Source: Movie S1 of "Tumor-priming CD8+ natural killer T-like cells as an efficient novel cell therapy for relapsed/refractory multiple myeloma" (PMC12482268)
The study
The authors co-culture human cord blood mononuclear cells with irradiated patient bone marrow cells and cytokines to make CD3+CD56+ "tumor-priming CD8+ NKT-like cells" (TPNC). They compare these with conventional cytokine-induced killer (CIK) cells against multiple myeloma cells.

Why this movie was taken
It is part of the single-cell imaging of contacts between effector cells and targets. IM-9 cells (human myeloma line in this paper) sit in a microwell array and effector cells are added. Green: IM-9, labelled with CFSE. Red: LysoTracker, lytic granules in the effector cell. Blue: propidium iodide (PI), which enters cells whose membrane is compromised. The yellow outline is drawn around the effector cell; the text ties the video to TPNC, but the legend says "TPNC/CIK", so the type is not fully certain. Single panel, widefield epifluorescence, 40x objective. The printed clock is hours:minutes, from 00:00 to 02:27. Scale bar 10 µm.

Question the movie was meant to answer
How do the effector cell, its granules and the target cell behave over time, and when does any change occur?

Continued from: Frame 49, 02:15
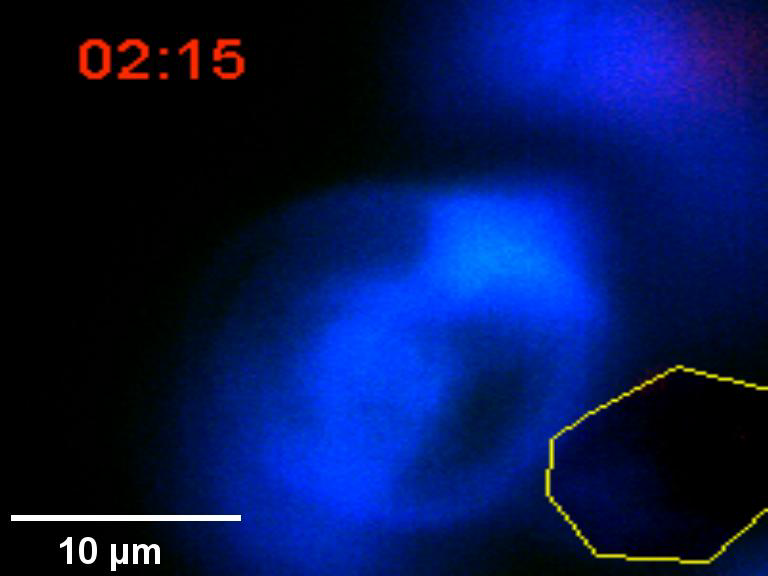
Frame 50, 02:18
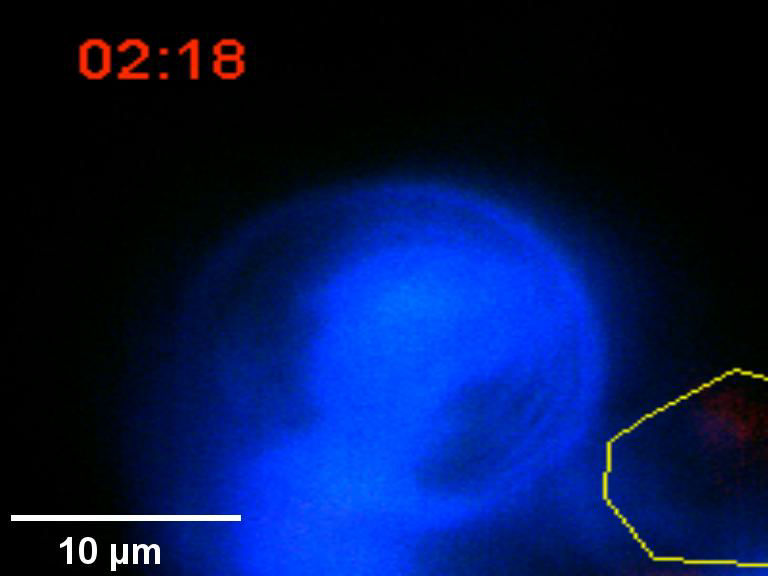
The effector has now pulled clear of its dead target. Its outlined front draws back about 2.5 µm in three minutes and lies outside the well rim for the first time in this withdrawal. A diffuse LysoTracker patch appears inside it, about 6 µm behind the tip, so some acidic granules remain and are not aimed at IM-9. Other cytotoxic lymphocytes can keep granules for later targets, but another strike is not shown here.

IM-9's remains stay strongly PI-positive without detectable CFSE. The bright rim mass has gone, and the brightest internal PI now lies within about 1 µm of where IM-9's own patch lay at 02:03–02:06. This suggests that the rim mass at 02:12–02:15 was a passing dead cell or debris, and that IM-9's PI-stained material stayed in place. Shifting contents remain possible, and the sharper rim means refocusing may contribute.

The PI-positive body overlapping the rim on another flank brightens and joins the central signal. It was approaching that rim from outside at 02:12, so a neighbouring dead cell is likelier than material spilling from IM-9. The effector-associated body has left view.

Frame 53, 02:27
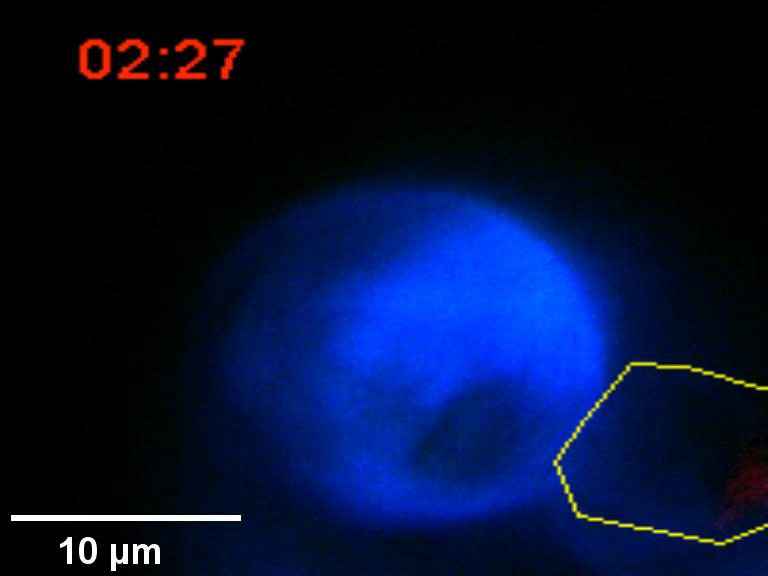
The effector withdraws from its dead target only briefly: it draws back about 1 µm more by 02:21, holds there, then pushes its front about 3 µm forward by 02:27 to touch the well rim again. Its LysoTracker-positive granules stay about 8 µm behind the tip, so this is probably renewed probing or crawling rather than a second strike.

IM-9 remains dead by the PI criterion, with no CFSE recovery. Its internal PI mass holds its place through 02:24. The PI-positive body across the rim weakens by 02:24 and is nearly gone by 02:27, which favours a neighbouring dead cell over contents spilling from IM-9. Strong PI stays inside after it leaves, confirming that IM-9 itself is stained. The internal signal also weakens and extends toward the rim above the effector by 02:27; the departing cell may have added to it, focus may have changed, or the remains may have shifted. Another LysoTracker spot visits the rim at 02:24, probably a passing effector. With several effectors nearby, the lethal hit cannot be assigned securely to the outlined cell.

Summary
Cytotoxic lymphocytes are known to kill by adhering to a target, turning lytic granules toward it and secreting perforin and granzymes, which open its membrane and trigger apoptosis. Here an effector, probably a TPNC, already touched IM-9 at 00:00 with granules facing it, and kept a lobe in the well for about two hours. Its LysoTracker-positive granules did not lock onto one synapse. They thinned at 00:12–00:15, gathered again at 00:18, swept along the contact, returned around 00:33–00:36, moved rearward by 00:54, and granules, partly perhaps from a second effector, were at the contact again at 00:57–01:06. IM-9's CFSE drifted down by nearly half in the first hour, fell about six times faster from about 01:03 while spreading into a haze, and was nearly gone by 01:27–01:39. PI first showed inside at 01:48, was clear by 01:54 and strong by 02:09, indicating membrane failure. The effector's lobe retracted as PI appeared, cleared the rim at 02:18 and touched it again by 02:27. Other effectors and PI-positive dead cells passed the well, so this was not a strictly one-to-one encounter.

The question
Partly. The order of events is visible: contact and granule polarization from 00:00, repeated at 00:18 and later, rapid CFSE loss at about 01:03–01:15, PI entry from 01:48, and effector withdrawal from 01:48 to 02:18. IM-9's death by the PI criterion is well supported, because PI stays inside at 02:27 after the overlapping bodies have gone; the extra brightness at 02:12–02:24 is partly theirs. The movie does not show granule secretion, and it cannot identify the lethal hit: several granule visits precede rapid CFSE loss, and a patch at 01:03 lay outside the outlined effector. LysoTracker dims in all cells during the movie, so late faintness is not evidence of granule release. The CFSE fade could include bleaching or defocus. One pair without an effector-free control cannot prove causation or compare TPNC with CIK.

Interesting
1. IM-9 lost CFSE roughly 30 minutes or more before PI appeared, and the target in the paper's other movie also lost about three quarters of its CFSE before its nucleus took up PI. Small PI should enter before large labelled proteins leave, so the fade may reflect bleaching, shedding of cytoplasm in apoptotic fragments, or loss of focus. Moderate confidence in the order, low in the cause. Effector-free wells, z-stacks with a second cytoplasmic dye and a caspase reporter would separate these.

2. The effector returned its granules to the target repeatedly, with no sustained polarization. This could mean several sublethal hits that add up, as reported for solid tumour cells, or failed synapses; killing of B lymphoma cells is described as more all-or-none [PMC8410835]. Moderate confidence in the movements, low in their meaning. Imaging target calcium for perforin pores, a granzyme B reporter and surface LAMP1 would test it.

3. The effector's lobe withdrew as PI entered, then its front touched the rim again. Target death may release the effector without ending its probing, or the timing may be chance. Moderate confidence in the sequence, low in the cause. Timing detachment across many pairs, with target caspases blocked, would test the link.

